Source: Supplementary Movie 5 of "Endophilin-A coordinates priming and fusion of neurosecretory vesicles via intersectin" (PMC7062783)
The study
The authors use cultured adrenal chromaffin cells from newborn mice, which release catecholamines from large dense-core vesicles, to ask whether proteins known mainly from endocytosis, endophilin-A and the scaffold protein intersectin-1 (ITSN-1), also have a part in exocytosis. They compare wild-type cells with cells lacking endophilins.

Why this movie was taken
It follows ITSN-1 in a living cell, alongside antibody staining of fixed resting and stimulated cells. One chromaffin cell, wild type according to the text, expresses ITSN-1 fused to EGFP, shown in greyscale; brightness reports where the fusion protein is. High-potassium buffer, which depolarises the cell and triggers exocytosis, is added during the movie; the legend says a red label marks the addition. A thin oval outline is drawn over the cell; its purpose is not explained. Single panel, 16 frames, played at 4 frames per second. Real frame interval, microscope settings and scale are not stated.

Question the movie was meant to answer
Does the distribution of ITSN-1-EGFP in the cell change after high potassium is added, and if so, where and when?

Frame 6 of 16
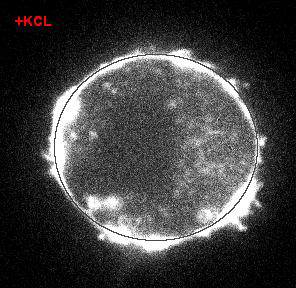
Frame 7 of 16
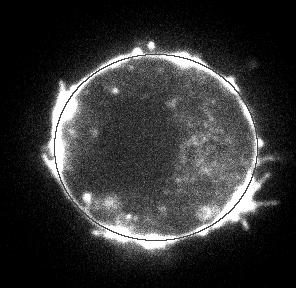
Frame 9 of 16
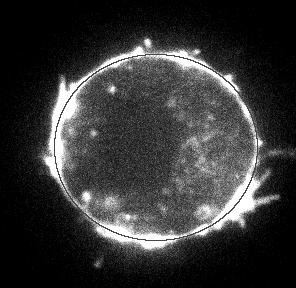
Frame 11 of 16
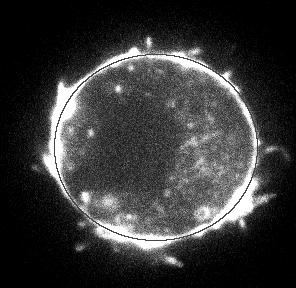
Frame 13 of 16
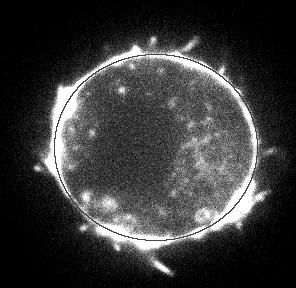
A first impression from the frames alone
ITSN-1 changes rank order, from clusters without a rim to a dominant cortical rim, within one frame step and without visible reversal. Seen: in frames 1 to 5 the border is as dark as background while clusters are detectable. In frame 6 the rim equals or outshines those clusters, and it persists to frame 16. Inference: a monotonic gain or offset change cannot reverse which structure is brighter, so ITSN-1 moved or the focal plane changed. The left perinuclear spot and the paired lower-left clusters keep their sites across the step, which argues against a large focus change. A sustained rim suggests stable capture by membrane or cortical partners, or continuous exchange, rather than a brief pulse.

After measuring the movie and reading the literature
Intersectin lights up cell edge after potassium
In the one adrenal cell filmed, tagged intersectin-1 goes from internal clusters with no visible edge to an edge that outshines the clusters along about half of its length in the frame marked for potassium and along most of it later, as the authors report, but the whole picture brightens abruptly in that same frame, so the size and speed of the change cannot be measured.

Intersectin-1 is a scaffold for vesicle traffic, and the movie asks whether it goes to the plasma membrane when a chromaffin cell is depolarised. This is one cell in one movie, without raw data or a buffer-only control.

The first reader saw internal clusters without a rim, then a dominant rim from frame 6. Cutting the border into 72 sectors, the edge exceeds even the dimmest of four clusters in 0 of 72 in frames 1-5. In frame 6 it exceeds their mean in 38 of 72, in frame 7 in 52 and in frame 16 in 63. The reversal is real but covers about half the border at the step, not all of it; in 8 sectors that never saturate the edge merely matches the cytosol. A resting rim at half a percent of the later image would have been detectable, and the cell did not shift sideways.

The inference is less safe. Uniform gain, offset or blur does not reverse the order. Local filtering can, though it leaves a bright outer edge that the resting frames lack; a mask or splice is not excluded. The imaging scale certainly changed: mean brightness rises 50-fold, with nucleus and empty background, which moving a fixed pool of protein cannot do. A lower-right cluster appears from nothing, other clusters fade in the next step, and interior similarity falls to 0.60, so a modest focus change may contribute. Fold change and speed cannot be read here.

The rim does not reverse: its median ratio to cytosol stays at 1.73-1.95 in frames 6-16, capped by saturation. Its later brightening is matched by the nucleus, while the sector count still rises, so slow spread is undecided. Capture versus exchange is untested, and so is dependence on potassium or calcium.

The source paper reports the recruitment itself, in text and movie title. Its fixed cells move the same way, about two-fold (Fig. 7; Suppl. Fig. 7), and the reviewers' reply calls the movement fast, limited to 300 ms. Fixed resting cells have signal up to the edge, unlike this movie, so its contrast may be exaggerated (inference). The authors credit Malacombe et al., which I could not open.

The four other movies carry a membrane dye, so there is no repeat. Verdict: real border recruitment in this cell is likely (about 70%), already in the source paper. What I add is a caution: the frame labelled +KCL also changes the brightness scale.

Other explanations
1. Uniform gain, offset or display change alone, about 3%: cannot reverse rank; does explain the global rise.
2. Resting frames treated differently in space (local filter, mask) or taken from another acquisition or channel, about 15%. For: 50-fold mean step at the label, empty resting edge unlike fixed cells. A high-pass at sigma 2-4 with threshold does bring rim/cluster to 0-0.1, so the reader's gain argument does not cover spatial filtering; but it leaves the outer edge at 0.7-0.9 of clusters, against 0.003 seen. Mask or splice not excluded.
3. Focal-plane change on addition, about 10%. For: interior correlation 0.60, a lower-right cluster appears, other clusters fade in the next step. Against: nuclear shadow and main clusters kept; simulated blur keeps the rim. A real z-step was not testable.
4. True border gain caused by fluid addition and not by depolarisation, about 2%: no control.

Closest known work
PMC7062783 (opened, the source): nearest; same movie and same finding. Left over: the sector count, the maintained rim/cytosol ratio and the warning that brightness scale changes at the label; no new biology. PMC3753573 (review, opened): ITSN1-L co-localises with exocytic sites in PC12 and bovine chromaffin cells; lamprey intersectin relocates on stimulation; no live rim time course in passages read. PMC1538555 (Malacombe 2006): tried, not in open collection; credited by the source, not verified. PMC12321584 (search listing only, a check, not opened): intersectin-1/endophilin condensates in synapses.

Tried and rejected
My first rim mask was selected for brightness in frame 6, so it overstated how complete the reversal is; redone with an independent mask. Offset, blur, blur plus clip, rolling ball and high-pass simulations: none matched both rim and outer edge. Noise in clusters (sd 9 before, 27 after) could not fix the gain because resting frames are clipped and compressed. Rim growth in frames 7-16: brightness is matched by the nucleus, yet the sector count still rises from 52 to 63, so specific spread is undecided. Searches 12, 19, 24, 30 and 32 showed no other live ITSN-1 rim report in the titles and openings returned.

